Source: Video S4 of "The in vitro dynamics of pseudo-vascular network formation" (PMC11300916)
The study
The authors film cancer cell lines from brain, breast, head and neck, and skin tumours, all seeded on a basement membrane gel in an assay adapted from the endothelial tube assay. They measure how the cells arrange themselves over time, compare the lines, and test drugs on one of them. The wider interest is vasculogenic mimicry, in which cancer cells themselves make vessel-like structures.

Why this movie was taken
It is the example for 4T1-T, a clone derived from the mouse mammary carcinoma line 4T1; each of the seven lines has one such movie. In this assay, 60,000 cells in 300 µl of endothelial basal medium (EBM-2) are seeded per gel-coated well of a 24-well plate; no drug is mentioned for this movie. Label-free phase contrast, 4x, in an Incucyte, single panel; wells were imaged in four quadrants. The gel surface is curved (a meniscus) towards the well edge. One image per hour; printed clock from 0 to 2 d 21 h (69 h). Field 4.34 x 3.25 mm; scale bar 1 mm.

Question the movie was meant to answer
How does the arrangement of 4T1-T cells on the gel change over time, and do they form any multicellular structures, when, and for how long?

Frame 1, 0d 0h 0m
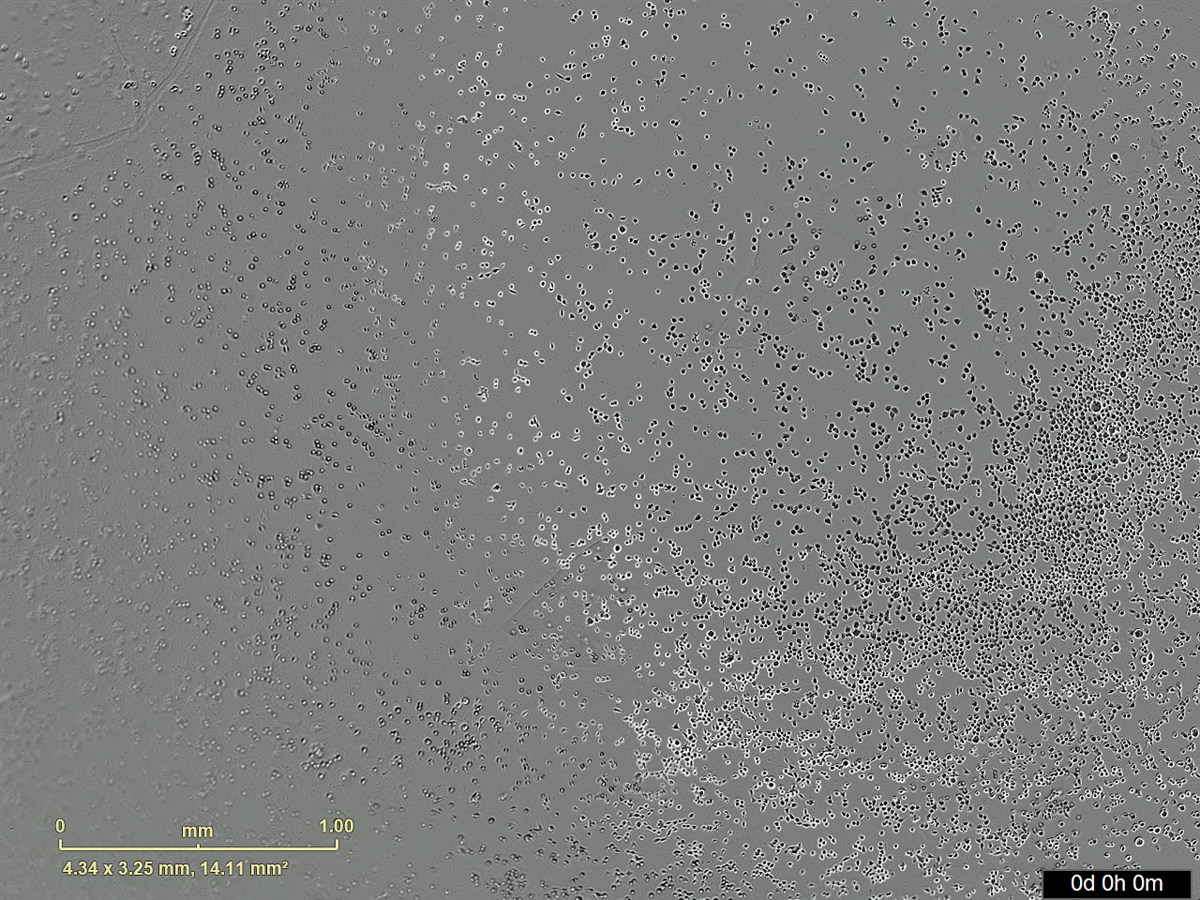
The system is a population of 4T1-T mouse mammary carcinoma cells resting on a basement membrane gel, a soft bed that in such preparations is mostly laminin and collagen IV. Cells grip these proteins through integrins and pull on them with actomyosin. On a compliant gel, that traction can strain the matrix and guide neighbours toward one another, while cadherin contacts can hold them together once they meet. Endothelial cells use this kind of behaviour to build cords within hours. The experiment asks whether these tumour cells, without endothelium, also arrange themselves into a network, or instead clump or spread, and how long any structure lasts.

At clock zero the cells have settled but are not yet organised. Most are rounded and single or in small groups and short rows, as expected of recently seeded cells with few mature adhesions; a few in the close-up already look angular or have short points, probably early attachment. They lie unevenly, crowded in a broad band toward one side and sparse elsewhere, probably because they drifted down the curved gel or were dispensed unevenly. The meniscus also changes focus and contrast, so paler cells toward the well edge need not differ biologically. The crowding gives some cells many neighbours within reach and others few, so local density may shape what forms.

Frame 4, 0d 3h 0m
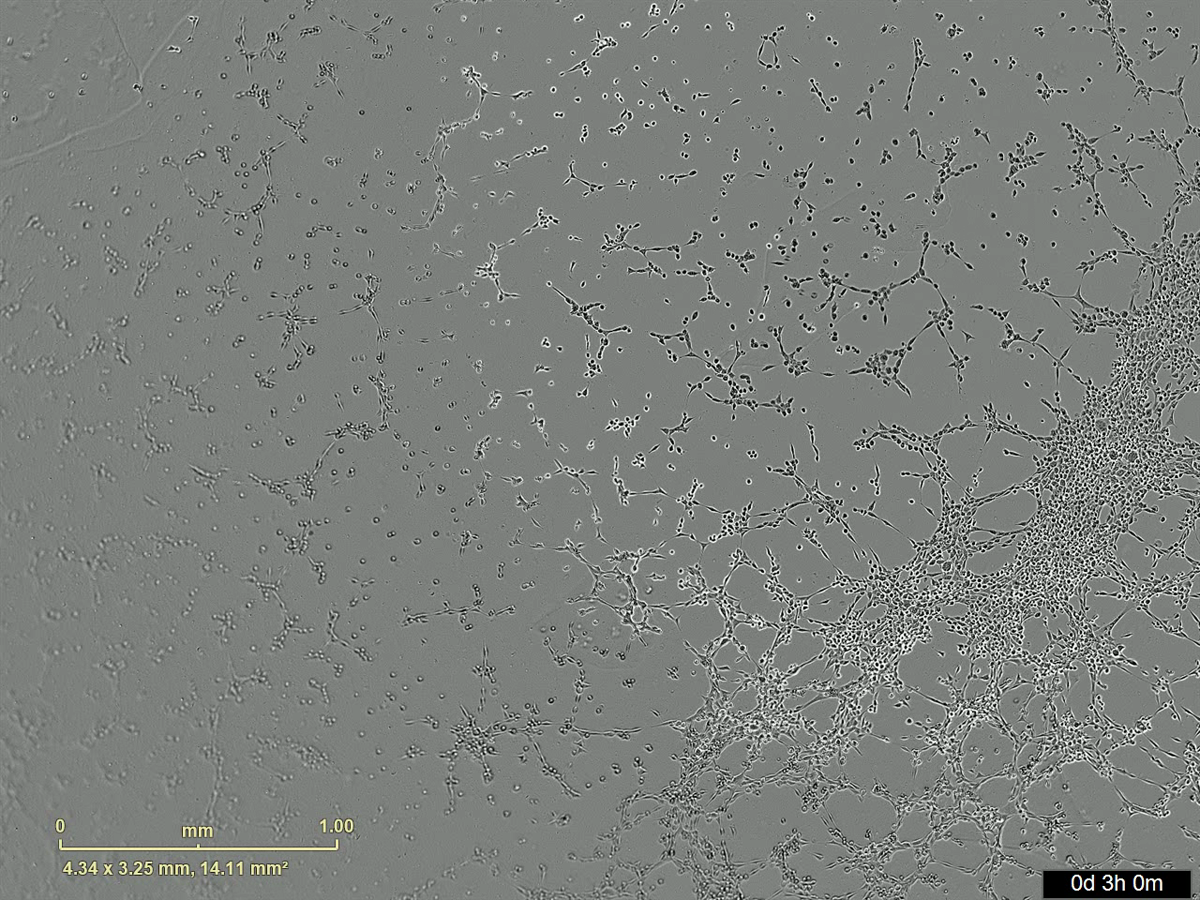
The 4T1-T cells have pulled themselves from a scatter into a network within three hours, far too fast for division to explain, so existing cells are moving and changing shape. Much of that movement is collective. From the first hour cells on both sides shift toward the crowded band, at roughly 30 µm/h beside it and only about 3 to 7 µm/h some 2 mm away, and round, unlinked cells travel with the rest. A shared, graded flow fits cells contracting the gel they all sit on better than each cell crawling alone; in other cell lines on Matrigel, cells and gel move together as holes open (PMC6834294). Chemical attraction could still contribute.

Cells were already pointed and linked in short chains by 1 h. By 2 h cords enclosed open meshes around the band, and by 3 h some gaps are wider and cleared of cells, and the band is more compact. Spindle cells lie end to end along the cords and span gaps between clusters, as expected if they align along strained matrix. Density does shape the outcome: where cells are sparse they form only short branched chains, star-like clusters and leftover round singles. These are cords of cells; nothing here shows a lumen, so they are vessel-like only in layout.

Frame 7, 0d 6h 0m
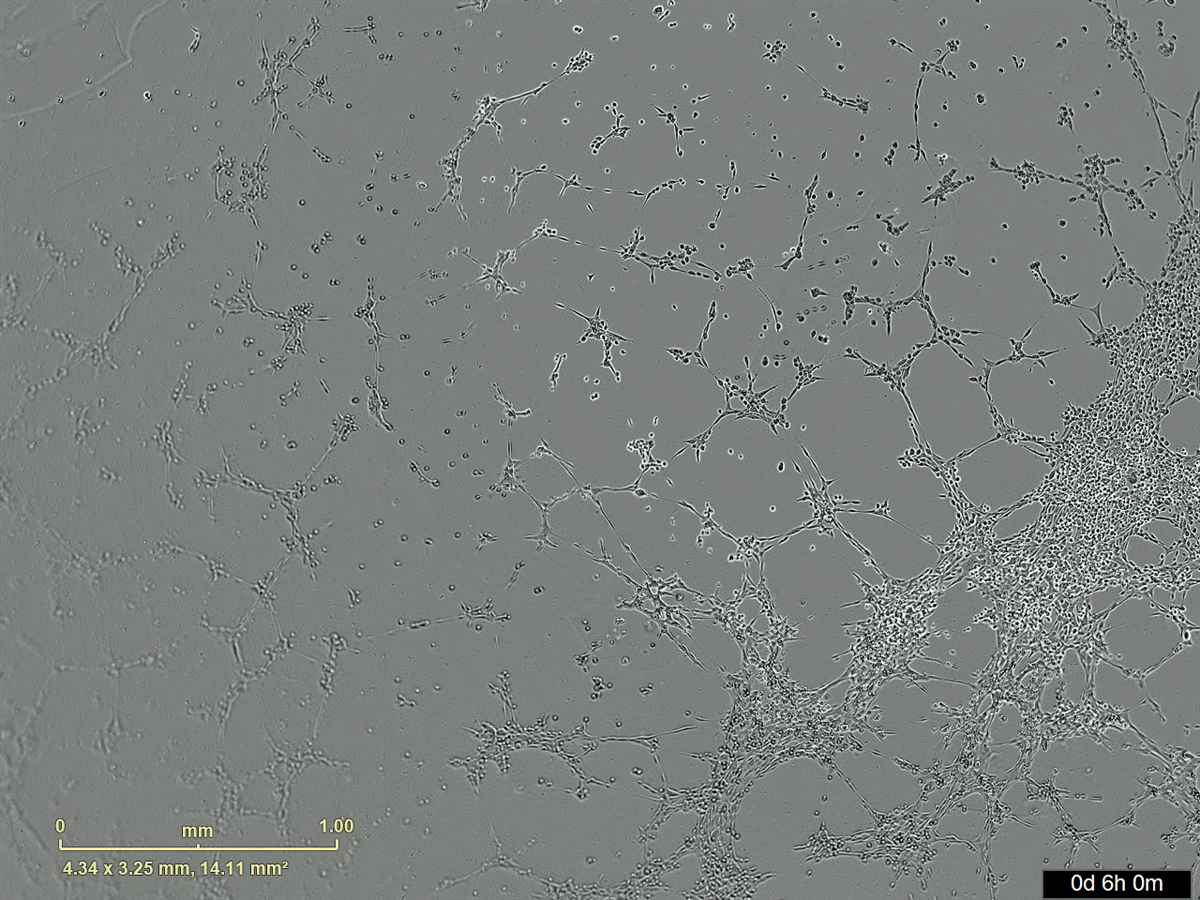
The 4T1-T network is now coarsening: its cells draw small meshes together into fewer, larger ones. Around the crowded band, many of the fine loops seen at 3 h have closed or merged, and their cells have gathered into thick trunks and dense nodes around wide, cleared spaces. By 6 h the band itself is opening into separate limbs, with spindle cells aligned along them. Sustained contraction would do this, with large nodes pulling in weaker links while cells add to cords already under tension, though directed migration could look similar.

Sparse cells are catching up. Former star-like clusters are now joined by long, thin bridges, some only about a cell wide, and fewer singles remain between them. So low density seems to delay linking rather than limit cells to short chains, as I suggested earlier. The links are not secure: one long chain in the sparse region, continuous at 5 h, is in separate compact pieces by 6 h, probably because tension exceeded its cell contacts or grip on the gel.

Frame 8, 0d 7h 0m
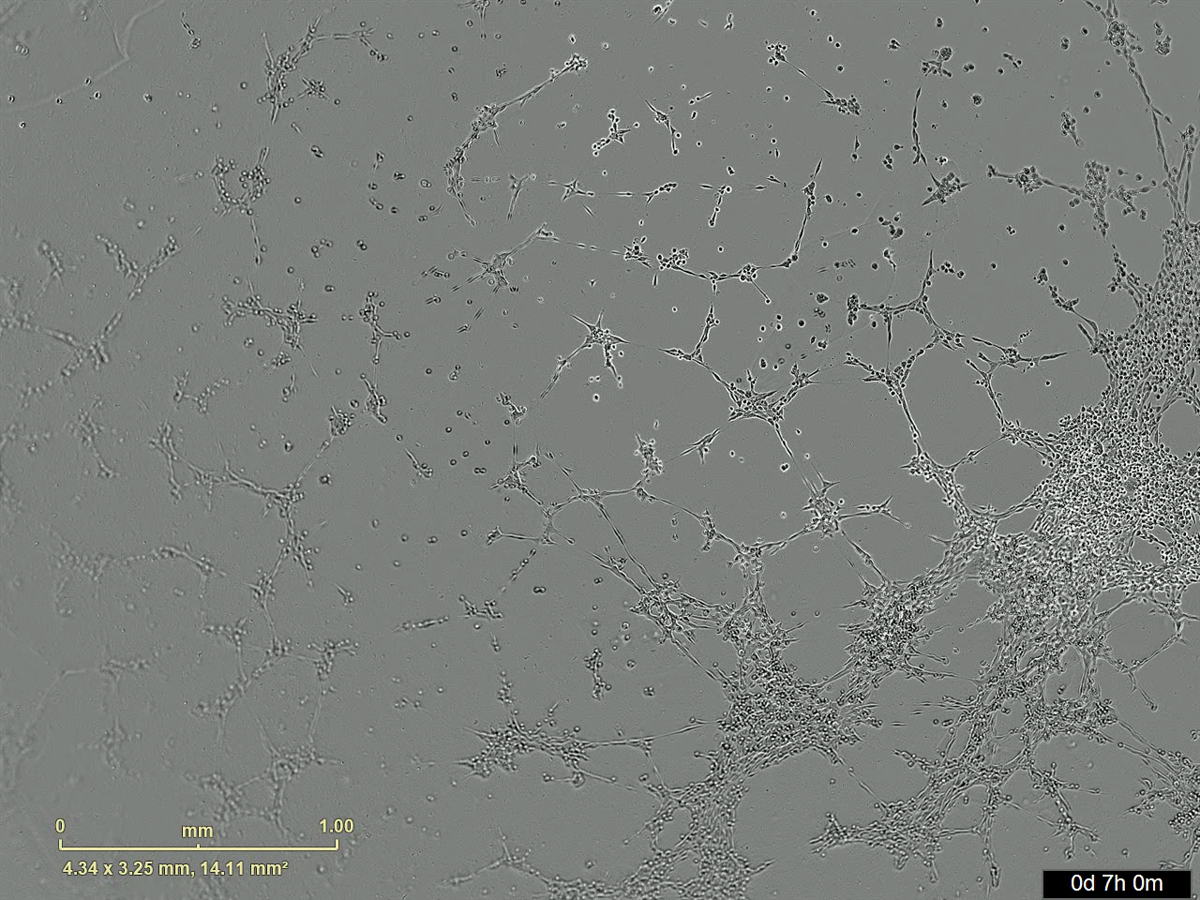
The network keeps coarsening over this hour, now by trading links: 4T1-T cells drop some bridges while completing others. Just off the crowded band, a star-like node loses its thin bridge to the band, leaving a blunt side branch, while spindle cells complete a strand to a neighbouring cluster. In the sparser region, one chain breaks and leaves a small star isolated, and a clump near the upper edge separates from its cord and becomes more compact. Elsewhere, short pieces are being drawn into a longer, still beaded line.

Inside the band, several small gaps shrink as cells pack into its limbs, while the wide meshes outside stay open. This fits sustained pulling, with weak links failing and cells gathering at strong nodes, although migration along cords could contribute. The clumping suggests that cell-cell adhesion may win where a cluster loses its anchoring links. Most major trunks persist.

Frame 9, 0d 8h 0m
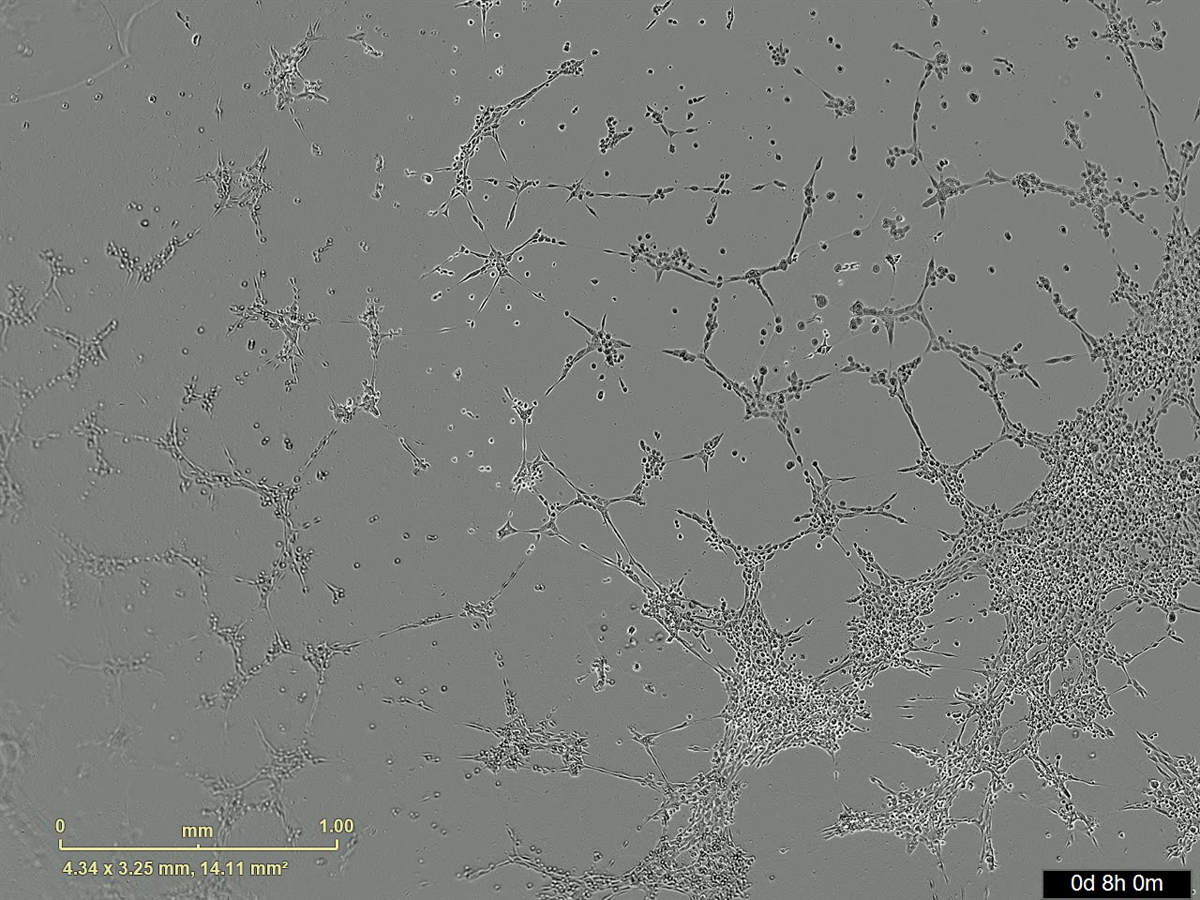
The dense side of the 4T1-T network is now starting to come apart into separate masses, as its cells gather into nodes and the links between them thin or fail. The limb beside the main band rounds up into a compact lobe, tied to the band by a narrow neck of stretched, parallel cells and to the next mass by thinner strands. That mass loses its fine bridge across the gap below, leaving a short spur, and a cord on the far side of the band splits into two facing ends. The band's small internal gaps largely close. This looks like local contraction and cell-cell cohesion outcompeting the bridges, though cells migrating into nodes could contribute.

Sparser cells are still building: neighbouring clusters join near the top of the field, and a spindle-cell strand spans a gap toward the paler region. Elsewhere a ring-like group collapses into a clump, and a star-shaped node loses its chain. Linking and breaking therefore run together, at different stages by density.

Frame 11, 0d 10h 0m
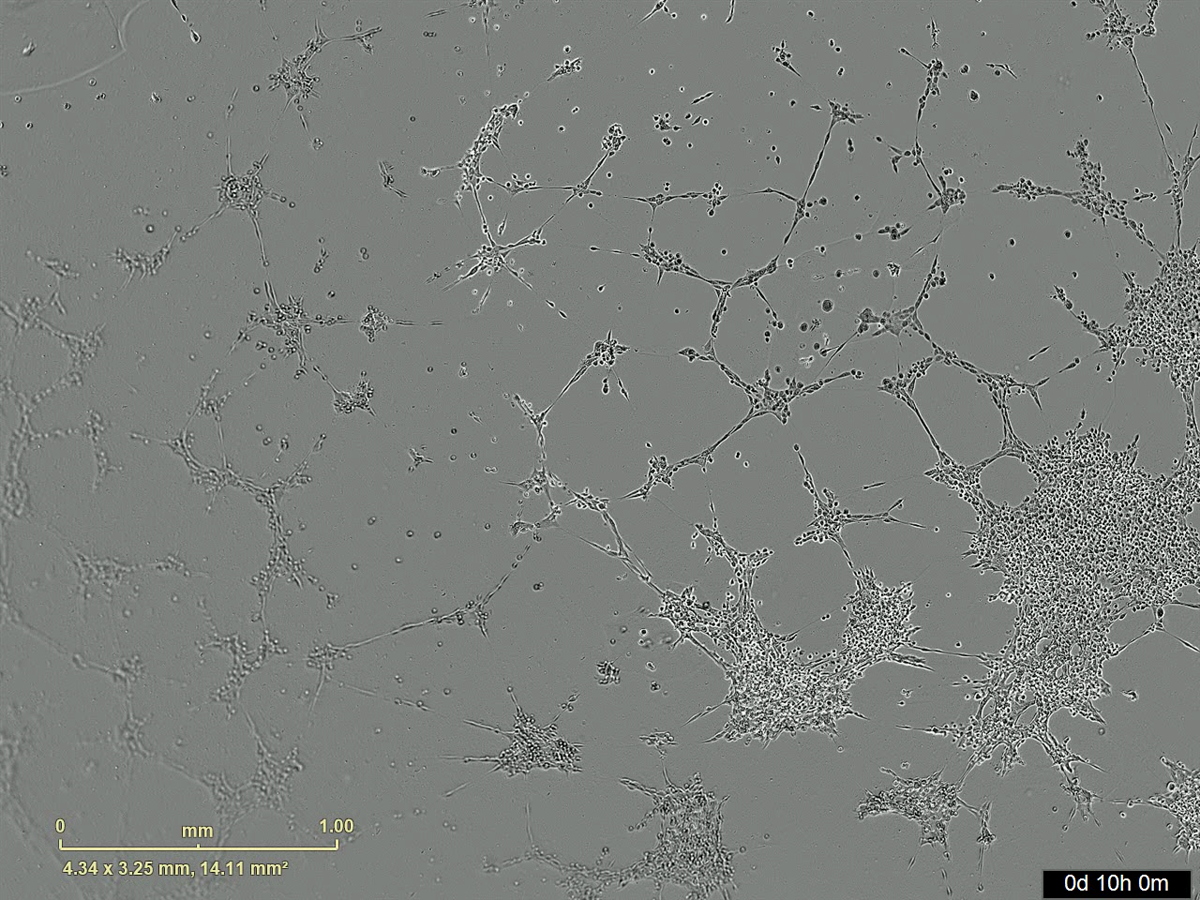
The dense side of the 4T1-T network is now breaking at its thick necks as well as its fine bridges. The central mass parts from the mass below it by 9 h, and by 10 h its neighbouring lobe has lost its broad neck to the main band, leaving only a thin strand of spindle cells across the gap. The band divides too, its upper part now held by a narrow link. The stretched, parallel cells seen in these necks before they failed fit tissue under tension, and the cleared gaps suggest each side pulls its cells inward, though migration into the masses could contribute. Spindle cells still project from their edges, so they probably keep gripping the gel while cohering.

A small mesh beside the band shrinks and rounds without closing. Farther out, relinking continues: one node loses its cord to a star-like cluster but gains a straight cord to another neighbour, and sparse clusters tighten into nodes joined by new thin bridges. The sparser network is outlasting the dense one's connections so far.

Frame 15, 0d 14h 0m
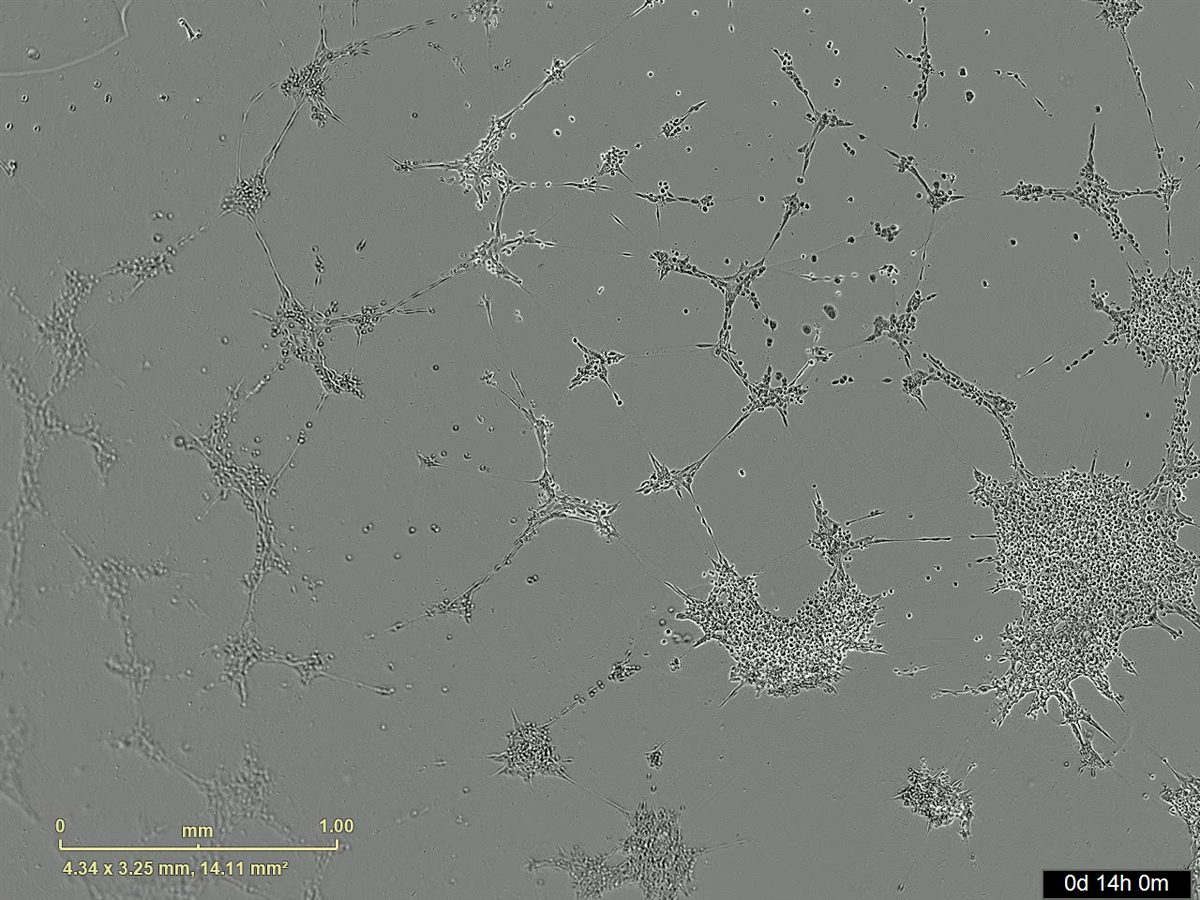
The dense 4T1-T cells are now consolidating into compact islands rather than holding meshes open. The last strand between the central mass and the main band is gone by 11 h. The small mesh beside the band shrinks steadily and has closed by 14 h, after one of its two outer cords detaches; most of the gaps in the lower band fill too. The central mass draws a neighbouring star-shaped node closer, shortening the neck between them. Contraction and cohesion explain this well, though cells crawling inward could contribute.

Islands can still reach for each other. Spindle cells from that node line up toward the band and nearly bridge the gap by 13 h, but the line is broken by 14 h. Faint straight lines crossing such gaps are probably strained matrix or very thin processes, which could guide cells.

Sparser cells keep remodelling: two distant nodes gain a long spindle-cell cord by 13 h, and small clusters merge into their neighbours. One node loses its cord and becomes an isolated star, so losses are now common here as well.

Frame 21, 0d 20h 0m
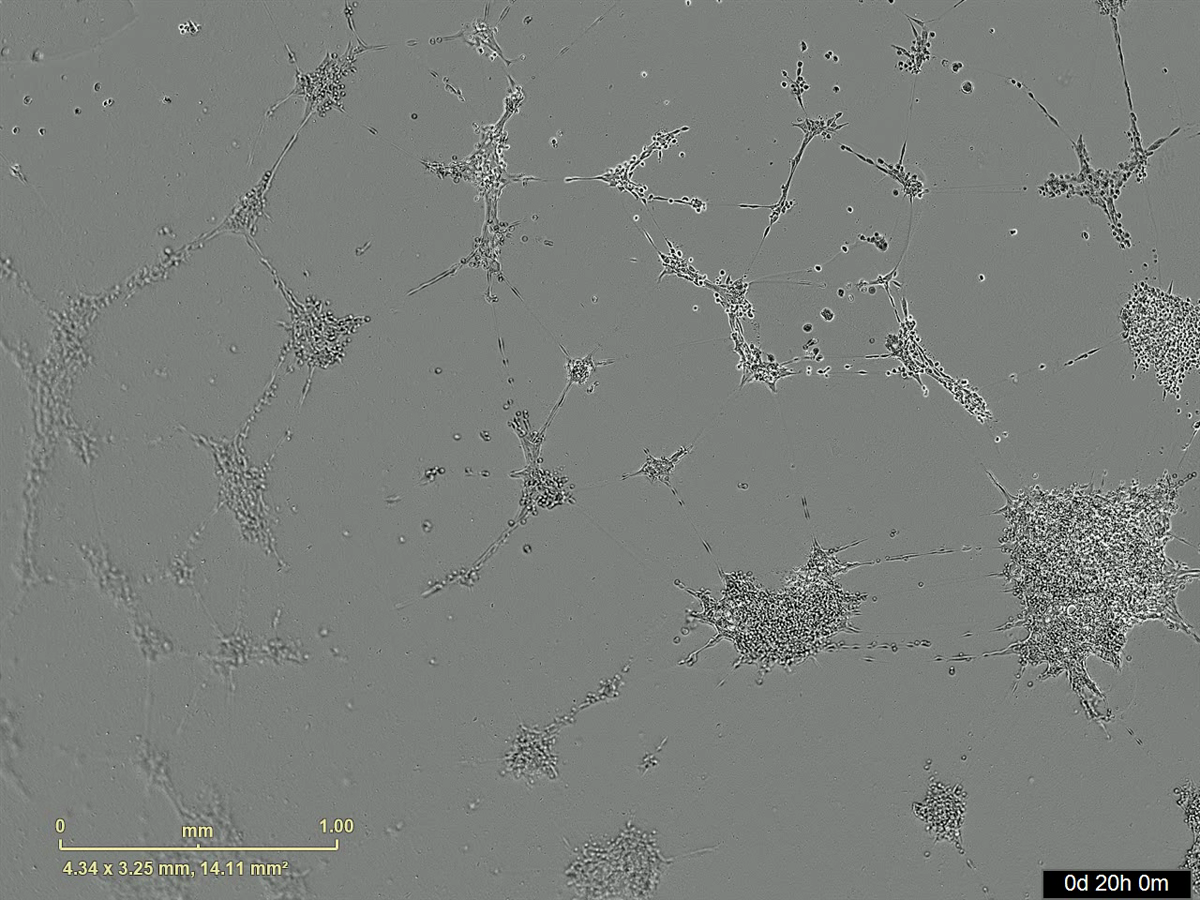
The 4T1-T islands keep tightening while their cells rebuild bridges between them. The central mass fills its deep notch and absorbs the neighbouring node, and smaller clumps round up with fewer projections, as expected if cohesion and contraction reduce their free edge. The cord above the main band thins at its neck, parts by 18 h and leaves a blunt, withdrawing end. By 20 h the limb to the upper mass has also failed.

Against this trend, spindle cells from the central mass complete a strand to the band by about 17 h that persists to 20 h, and a looser row forms below it. These cells follow the faint straight lines seen earlier in this gap, which strengthens the idea of guidance by strained matrix, though very thin processes could also do this.

Sparser cells exchange links too: one star loses its cord while another gains one, and toward the paler edge clusters join into a long, thick cord. A focus shift at 20 h makes cell texture unreliable.

